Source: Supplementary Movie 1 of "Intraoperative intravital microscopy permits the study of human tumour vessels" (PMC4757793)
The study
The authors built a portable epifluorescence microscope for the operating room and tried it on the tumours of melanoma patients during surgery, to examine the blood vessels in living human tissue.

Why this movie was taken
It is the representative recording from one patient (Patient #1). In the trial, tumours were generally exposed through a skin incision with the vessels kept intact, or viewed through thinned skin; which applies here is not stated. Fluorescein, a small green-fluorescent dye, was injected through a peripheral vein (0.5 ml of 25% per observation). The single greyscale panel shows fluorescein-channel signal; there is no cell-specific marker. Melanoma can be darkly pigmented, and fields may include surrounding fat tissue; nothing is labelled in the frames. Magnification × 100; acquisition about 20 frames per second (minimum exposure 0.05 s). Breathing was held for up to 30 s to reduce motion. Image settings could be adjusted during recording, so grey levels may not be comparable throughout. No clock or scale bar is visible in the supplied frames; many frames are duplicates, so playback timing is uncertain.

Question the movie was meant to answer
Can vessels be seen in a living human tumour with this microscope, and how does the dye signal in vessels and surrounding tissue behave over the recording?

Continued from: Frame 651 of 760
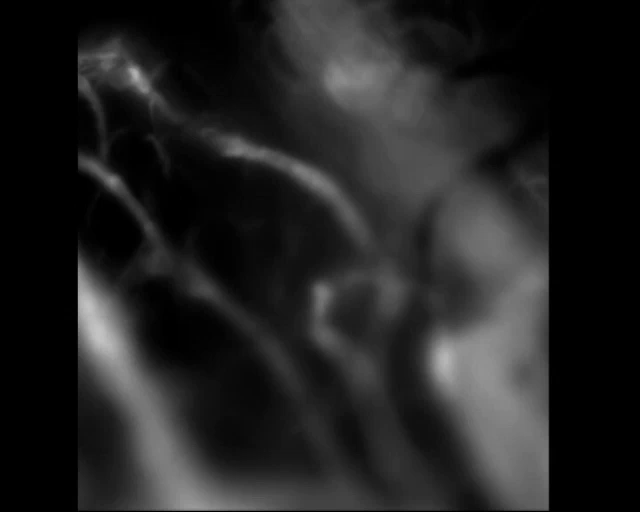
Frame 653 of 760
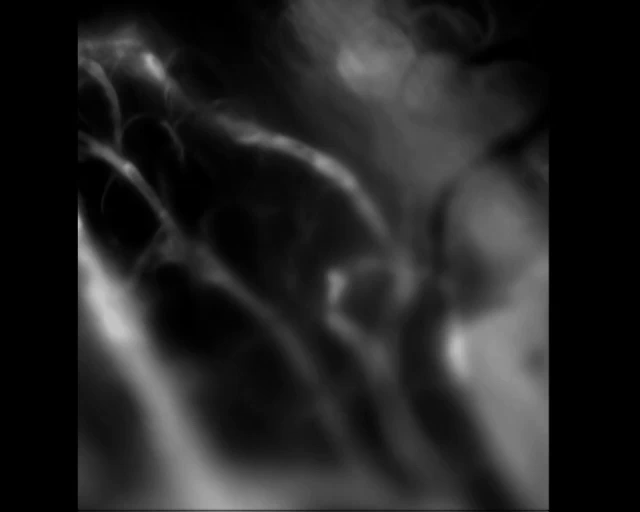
The slow vessel now seems to join the tortuous vessel's loop: the short gap between them closes to a faint bridge as the tissue slides and comes back into focus. Two frames, about 0.1 s if playback matches acquisition, with the capillary arcs around adipocytes sharpening at the same time, make refocusing the main reason for the sudden change. The bridge appears where the advancing dye front was due, however, so both probably contribute. A real junction would complete a route across the fat, though overlap at that faint point is still possible.

The vessel stays bright and continuous while the side branch beside the trunk is crisp again, which weakens tilt as the cause of its brightening.

Its lumen also breaks into brighter and darker segments. Dyed plasma between clusters of undyed red cells would look like this, and moving beads of that kind were followed here before the bolus; uneven depth or calibre could add to it. Two frames are too few to follow these particular segments. The adipocyte spaces and the cleft stay dark, with no leakage evident there.

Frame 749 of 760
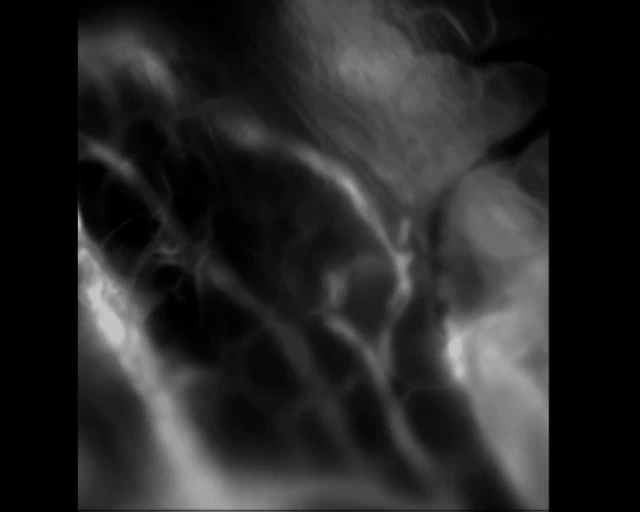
Blood can now be seen moving through the slow vessel toward the loop. Bright and dark segments slide along it from the bent vessel's side, slowing around frames 700–720 and speeding up again, as dyed plasma between clusters of undyed red cells would. The vessel meets the limb nearest the glowing lobule at a sharp node, and both limbs of the loop converge below into one vessel, encircling an adipocyte-sized dark body. The link at the node weakens and returns as a dark segment reaches it, so passing red cells explain this better than closure. The node and the limb beside it brighten as this dyed blood arrives.

The beaded strand along the lobule reappears from the node. Bright stretches and dark gaps move outward along it, so it probably carries blood away from the loop, and its fading before frame 623 may have been undyed blood passing through as well as focus. The loop, trunk and lobule sharpen while the bent upper vessel blurs, which indicates tilt or a depth change.

The trunk's interior becomes mottled around a bright core that stays put. Uneven plasma and red cells, or small vessels overlying its wall, could explain this. Fine wavy fibres on the lobule are probably septal collagen. Adipocyte spaces and the cleft stay dark, so leakage remains unproven.

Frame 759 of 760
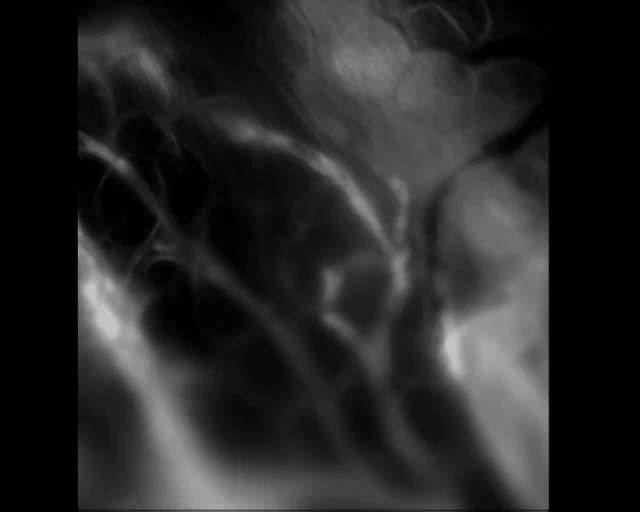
The vessels stay perfused, and the tissue shifts slightly in depth, exposing more of the capillary supply to the fat. Two fine branches leave the long vessel, one beside a bright bead and one farther along, and curve around neighbouring adipocytes; the second reaches almost to the trunk. They sharpen within two or three frames while the vessel below the loop softens, so this is refocusing, not new filling.

The slow vessel still delivers blood to the loop's node, its bright segments sliding toward it. The beaded strand again extends from the node to a small hook at the lobule's edge as a bright stretch moves outward along it, so its gaps are probably red-cell clusters in transit. On the lobule, the wavy fibres give way to rounded fat cells, which fits collagen lying at another depth. The trunk's mottling softens and partly returns around a stationary core, favouring structure at a particular depth over streaming blood.

The movie shows dye-filled vessels in living fat, probably around the tumour, but no tumour cells are identifiable. Flow direction is readable in the slow vessel and probably in the strand leaving the node, not in the long vessel or trunk. Neighbouring adipocyte spaces remain dark, while the glowing lobules leave leakage unresolved.

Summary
Blood-borne fluorescein reveals the microcirculation of living fat, probably beside the patient's melanoma. Before the bolus, adipocytes appear as dark bodies with faint rims; their lipid droplets probably exclude the water-soluble dye. Blood is already moving: by about frames 130–305, beads travel along a faint vessel crossing the fat, always the same way. Dye first shows from about frames 341–365 (17–18 s if playback matches acquisition) in a tortuous vessel with a small loop and a broad marginal vessel, then along a long vessel by about 389. A wide trunk fills from about frames 415 to 495, as a late-filling collecting venule might. Four black interruptions (frames 499–529) with stepwise dimming reflect the recording or its settings, not washout. From about frames 575 to 653, a dye front moves down the bead-carrying vessel to the loop. Its segments keep moving, and a strand along a fat lobule probably carries blood away from the junction. Vessels remain perfused at the end. Focus and changed settings confound brightness, and flow direction in the long vessel and trunk is not established.

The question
The movie answers this partly. Perfused vessels in living human tissue are clearly visible: none is dye-bright at frame 305, whereas frames 369, 443, 527 and 759 show a growing network with capillary-sized branches. However, the identifiable surroundings are fat, and no tumour cells can be recognised, so vessels inside the tumour itself are not demonstrated. Dye enters different vessels at different times and persists to the end. After frame 531, with no further interruption, the glowing lobules keep brightening while the long vessel fades by roughly a third, although depth changes add uncertainty. Neighbouring adipocyte spaces stay dark. Leakage in the lobules is possible but unproven; in human sarcomas, this group reports background stroma filling by about 5–6 minutes (PMC10130404), far longer than this recording. Changed settings prevent absolute measurement of dye kinetics or washout.

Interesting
One vessel carries flow throughout the readable views but fills with dye more than 200 frames (10 s) after its neighbours. Its contents move about one adipocyte width in 20 frames, or roughly 50–100 µm/s if adipocytes are 50–100 µm across and playback matches acquisition. Similar imaging of human sarcomas found mean speeds near 290 µm/s in tumour and 430 µm/s in control areas (PMC10130404). Slow flow through a long route would explain the delay; confidence in direction is high, in speed low. A scale bar and timed frames, with labelled red cells, would settle it.

The fine vessels appear before the trunk peaks, suggesting drainage into a venule. Confidence is low, since the marginal vessel meeting the trunk lights up with the earliest ones. Fixed-exposure arrival curves would give flow direction; smooth-muscle staining of a biopsy would help distinguish arteriole from venule.

Some fat lobules glow while neighbouring adipocytes stay dark, on either side of an unfilled cleft. The region was already pale at frame 305, so autofluorescence contributes, but its later gain needs dye in deeper vessels or interstitium. The cleft shows no moving contents and is probably a gap between lobules, although a vessel without flow cannot be excluded. Depth-resolved imaging before and after dye, compared with a large dextran that crosses vessel walls poorly, would separate leakage from deep vessels.

